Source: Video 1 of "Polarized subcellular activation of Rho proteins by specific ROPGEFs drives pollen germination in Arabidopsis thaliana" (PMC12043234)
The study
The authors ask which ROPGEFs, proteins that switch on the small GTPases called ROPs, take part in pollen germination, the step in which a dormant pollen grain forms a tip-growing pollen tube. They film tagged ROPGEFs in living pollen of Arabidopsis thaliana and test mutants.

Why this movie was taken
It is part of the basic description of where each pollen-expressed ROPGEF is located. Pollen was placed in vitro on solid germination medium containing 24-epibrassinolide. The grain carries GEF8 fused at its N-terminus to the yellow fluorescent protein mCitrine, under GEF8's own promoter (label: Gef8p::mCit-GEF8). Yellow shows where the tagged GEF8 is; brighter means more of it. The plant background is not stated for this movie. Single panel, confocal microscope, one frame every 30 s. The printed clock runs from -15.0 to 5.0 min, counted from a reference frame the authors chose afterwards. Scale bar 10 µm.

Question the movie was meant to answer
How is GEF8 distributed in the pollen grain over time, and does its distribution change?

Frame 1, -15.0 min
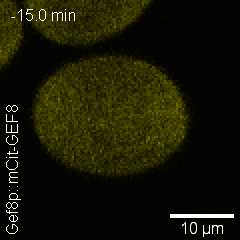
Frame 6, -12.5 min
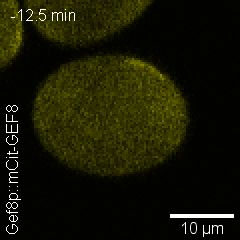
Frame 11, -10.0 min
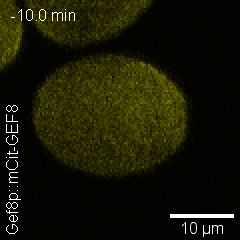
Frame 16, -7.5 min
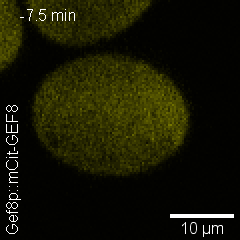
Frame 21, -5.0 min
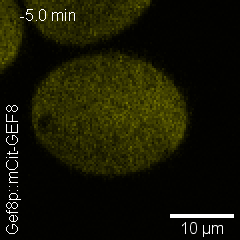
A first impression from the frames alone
GEF8 makes a brief, strong membrane pulse about 13 min before any bulge, then lets go. Seen: the edge is unmarked at -15.0 min. mCit-GEF8 forms an arc by -14.0 min over about 10 µm, peaks at -13.5 to -13.0 min and is mostly gone by -12.0 min, with the grain outline unchanged. The strongest membrane recruitment of the movie is therefore early and short-lived. Known: ROPGEFs activate ROPs at the membrane, and a lasting apical cap would be the simple expectation. Inference: GEF8 may act as a short trigger that starts polarity, then is released by inactivation, receptor turnover or negative feedback. The quiet upper neighbour argues against a global focus jump, but a slight roll of this grain is possible.

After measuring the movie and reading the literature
GEF8 briefly marks pollen edge before tube emerges
In this one pollen grain the protein GEF8 gathers for about two minutes on a patch of the edge, near where the tube appears some 13 minutes later, and then fades; the source paper already shows this very grain and measures 22 like it.

Three tests that would settle the cause could not be run: z-stacks of this grain, a free fluorescent protein in the same grain, and GEF8 with an active-ROP sensor together. What follows is about one grain seen in one plane.

A pollen grain must choose a point on its surface before it can push out a tube. In this grain GEF8, an activator of ROP switches, is at first spread through the cell. It then gathers in an arc on the upper right shoulder. With the outline refitted in each frame, this is the only arc that passes my threshold in the 15 minutes before emergence. It lasts from about -14 to -12 min and peaks at -13.5 min (z = 9.4). Grain outline, position and mean brightness hardly change, and nothing saturates. The first reader's observation is right, apart from a width nearer 4-8 µm than 10 µm.

Two details changed on rechecking. Fainter edge brightening later in the movie is visible by eye but does not pass as an arc. And the layer just beneath the arc brightens together with it, then stays bright while the edge fades. That may mean local release, but a patch tilted out of the plane would look similar, so I give tilt about 15%.

The same test finds arcs in 2 of 5 other movies, GEF9 and GEF11. S518A has none. GEF12 has one weak feature near a vacuole, which I do not count as an arc but which did pass. The active-ROP movie could not be scored and shows only a weak edge by eye.

The finding is the paper's own headline result. The paper describes accumulation for 2-12 min within 15 min before germination, lost and regained, in 90.9% of 22 GEF8 grains against 2 of 17 for GEF12. Fig 1A shows this grain at -13:00 with the arc, and Fig 1B marks it. Fig 3 shows that polarization drops without the C-terminus or with S518A.

The reader's 'short trigger' is close to the authors' hypothesis that the first phase marks initiation. Average active-ROP signal outlasts average GEF8 (S7A; Fig 1C), but in different grains. Inactivation, receptor turnover and negative feedback remain untested.

The nearest other paper found, PMC4404733, reports vesicles gathering transiently under the same site 3-20 min before germination.

Verdict: real, and already reported and plotted from this grain. Nothing firm is left as new.

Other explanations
(a) Roll or tilt of a lasting patch: about 15%. For: single plane; a tilted patch would blur into the persistent submembrane glow. Against: area within 1%, centroid within 1 px; transience across many grains in Fig 1C. Needs z-stacks; cannot be run.
(b) Focus or gain jump: <3%. Grain mean flat; the upper neighbour drifts from 39.5 to 35.3 without a step.
(c) Bulk cytoplasm or thickness: <5% for the thin arc; likely contributes to the later broad cloud. Needs free fluorescent protein in the same grain; cannot be run. GEF12 is a partial substitute and shows no clear arc.
(d) Short trigger released by inactivation, turnover or negative feedback: timing fits, mechanism untested; about 25%. The authors hypothesize that phase one marks initiation. Average active-ROP signal stays near 1.3 until about 0 min (S7A, n = 12) while average GEF8 falls after -5 min (Fig 1C), but in different grains, so it is only suggestive.
(e) Exploring, shifting patch: about 50%, not exclusive of (d); proposed by the authors. In this grain my test detects no second arc before emergence, which does not favour it.

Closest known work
PMC12043234 (source, opened): same grain and event, quantified in n = 22; release mechanism not established in the passages read. PMC4404733 (opened at passages): ARO1-GFP vesicles accumulate transiently beneath the future germination site about 3-20 min before germination, after weak wandering signals; same cell and time scale, different protein and vesicles. PMC6070293 (opened at passages): fission yeast Ras1/Cdc42 patches appear and vanish before stabilizing, with GAP negative feedback; similar logic, different organism. Left as new: nothing firm; only the unproven submembrane detail below.

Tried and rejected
A check cross-movie ratio: inflated by vacuoles, masks merged or failed. A check fixed outline: confounded by drift, giving large false peaks in GEF12 and near emergence in the main movie. A check: syntax error. A check replaced both. It overturned two statements in my first version: that weaker arcs measurably return in this grain, and that the inner layer brightens while the rim dims (it rises together with the arc and then stays high). Focus jump, saturation and repeated frames rejected.

